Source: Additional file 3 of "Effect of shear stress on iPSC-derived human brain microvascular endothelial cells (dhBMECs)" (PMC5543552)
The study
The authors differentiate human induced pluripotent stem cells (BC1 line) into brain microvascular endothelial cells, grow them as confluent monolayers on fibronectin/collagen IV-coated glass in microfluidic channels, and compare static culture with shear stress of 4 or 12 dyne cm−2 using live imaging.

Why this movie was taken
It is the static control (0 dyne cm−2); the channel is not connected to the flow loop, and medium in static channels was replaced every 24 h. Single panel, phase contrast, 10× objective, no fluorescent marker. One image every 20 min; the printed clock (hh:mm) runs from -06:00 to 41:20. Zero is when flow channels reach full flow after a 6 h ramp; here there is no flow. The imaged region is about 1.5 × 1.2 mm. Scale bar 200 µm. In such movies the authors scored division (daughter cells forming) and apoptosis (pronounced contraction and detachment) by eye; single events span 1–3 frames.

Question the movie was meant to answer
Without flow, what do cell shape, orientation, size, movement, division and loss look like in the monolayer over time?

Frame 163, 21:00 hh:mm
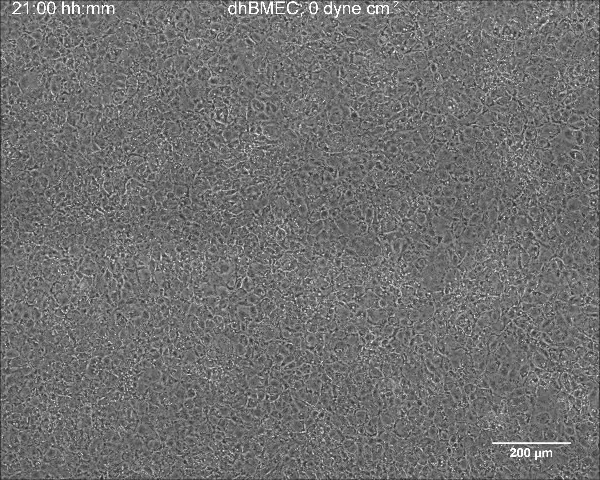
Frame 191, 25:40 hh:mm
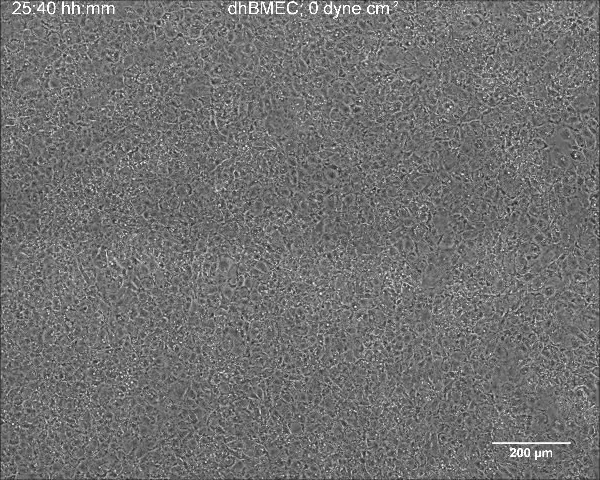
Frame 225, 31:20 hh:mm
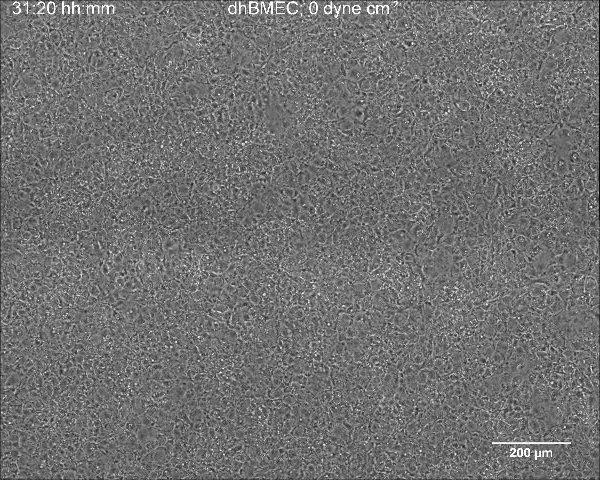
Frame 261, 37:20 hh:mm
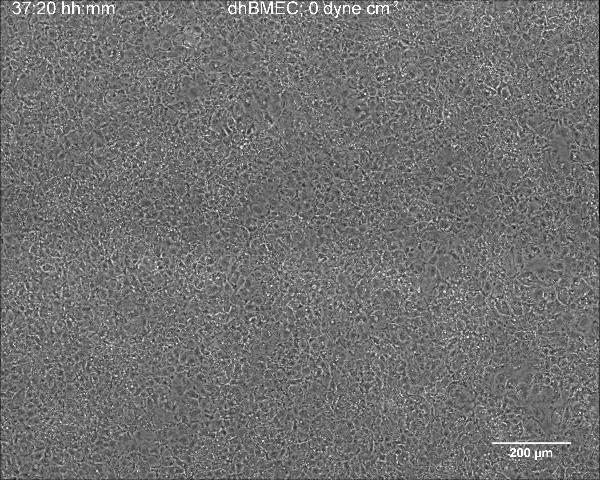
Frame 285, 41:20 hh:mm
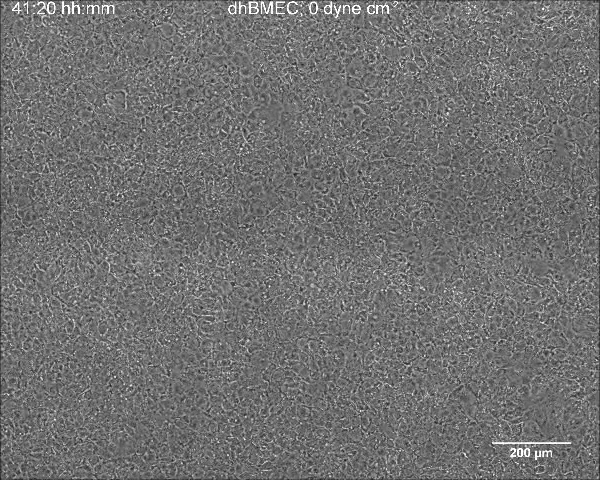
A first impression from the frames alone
A spread area collapses at least several times faster than the sheet moves, then reopens within about two hours. Seen, from the notes: about 3,000 µm² at 36:20 falls to well under half within 20 min, and the area returns from 38:40. If treated as a disc, this means the edge advanced at least about 9 µm in 20 min, or roughly 27 µm per hour, against a typical local displacement of about 2.5 µm per hour. Inference: steady crowding or crawling fits poorly. A sudden contraction or partial detachment of a thin cell, or a neighbour sliding over it and back, fits better. Any barrier opening would probably be brief. A handling disturbance or focus change is possible, although the collapse looked local.

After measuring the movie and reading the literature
A smooth patch is crossed, not collapsed
In one event in a still-cultured blood-vessel cell sheet, a smooth patch seems to halve within 20 minutes, but its surroundings hold still while fresh cell detail of unproved origin covers one corner and fades over about four hours.

The cause of this single event could not be established, and the one test of a specific cause, division, did not support it. What can be settled is whether a spread area collapsed and reopened. It probably did not.

The loss of smooth area is real in the images: 2,899 µm² at 36:20, 1,492 at 36:40 and 460 at 37:20. The field is steady over the first step, and the core of the change decorrelates to the 0.3rd percentile of the field. Yet only one corner gains texture in that step, and 8 of 8 windows around and inside the patch stay within one pixel per axis, two of them matched weakly. Because smoothness is averaged over several micrometres, small objects erase large areas: pasting in that corner, or drawing a stationary line, reproduces the fall. The proposed 9 µm edge advance is therefore unsupported. The sheet speed used for comparison is also lower than the published static mean, about 6 µm per hour.

The reopening is slow and confounded. Core texture falls from 37:20 and reaches its old level only near 41:20, though most of the fall is within two hours. Area bounces between 39:00 and 39:20, during a whole-field shift and focus disturbance at 38:00–39:20. That is the condition the first reader said would refute it, and it applies to the return, not to the loss.

A ridge crossing the corner makes a neighbouring cell's edge or body moving in the likeliest reading, at about 45%. This keeps half of the first reader's suggestion; sliding back is not shown. Division remains possible, because the sequence resembles the paper's example and division is common. But a dark body was there beforehand and persists, and new pairs of dark bodies are frequent at random places. Contraction or detachment fits poorly.

One strict hit occurs in the 4 dyne movie and none in the 12 dyne movie. Halving by threshold is routine: 37 of 621 patch-steps here, with 18 reopening, which weakens any claim from area alone.

The paper does not describe this patch; its static junction stains show a closed network in fixed cells. Reporter work on iPSC-derived brain endothelium already follows local events and finds junctions reorganising to prevent transient leakage. Barrier opening is untested here.

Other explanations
1. Division of a cell at the corner: about 25%. For: the dark bar at 37:20 and later bodies resemble Fig. 4a–c, and static division (about 1% per hour) is about eight times commoner than apoptosis (0.12%). Against: a dark body was present before and persists; the upper of the later pair fades to 1.8 SD by 39:20; random places gain a new pair in 262 of 2,000 trials, so a pair is weak evidence.
2. Apoptosis, loss or debris: about 15%. For: a bright granule that persists near (267,120). Against: rarity; no clear rounded body leaving.
3. Contraction or partial detachment of the thin cell (first reader): about 8%. Against: 8 of 8 windows in place; two of them match weakly.
4. Threshold fluctuation or focus alone: about 7% for the loss. For: about 6% of smooth patch-steps halve anyway. Against: steady field, local decorrelation. For the reported return at 38:40–39:20 the global disturbance is a serious confounder, although core texture had begun to fall by 37:40.

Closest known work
Nearest: PMC9636829 (passages opened): iPSC-derived brain endothelium with a junction reporter in 2D and 3D; mitosis, apoptosis and neighbours followed at 5 min, with junctions reorganising so that transient leakage is prevented. Same cell type and class of local event; the present movie is coarser, unlabelled and does not identify its event.
PMC5543552 (source, opened): divisions and apoptoses scored by eye in these movies; no patch event.
PMC4268690 (passages opened): endothelial tissue contracts toward and then expands from division sites, measured by PIV.
PMC7815704 (passages opened): 1–5 µm lamellipodia overlapping neighbours and retracting; the textured corner here is larger.
PMC6119192: search abstract only, not opened; oscillating junction-based lamellipodia.
Left as new: one unexplained local event, no new mechanism.

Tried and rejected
My earlier preference for division was dropped: dark bodies precede the event and persist, and the control search found only 3 transient bodies, 1 of 3 followed by a pair, against 564 of 4,000 random places. A second smooth area (x 258, y 205) showed no abrupt change. Threshold area alone was rejected as proof. Of six area drops viewed, five lacked a comparable body and mostly split at narrow bridges. Whole-pixel matching was too coarse to give field speed. A first script failed on import. Untested for want of data: leak, membrane overlap, calcium, myosin, 1 min imaging.

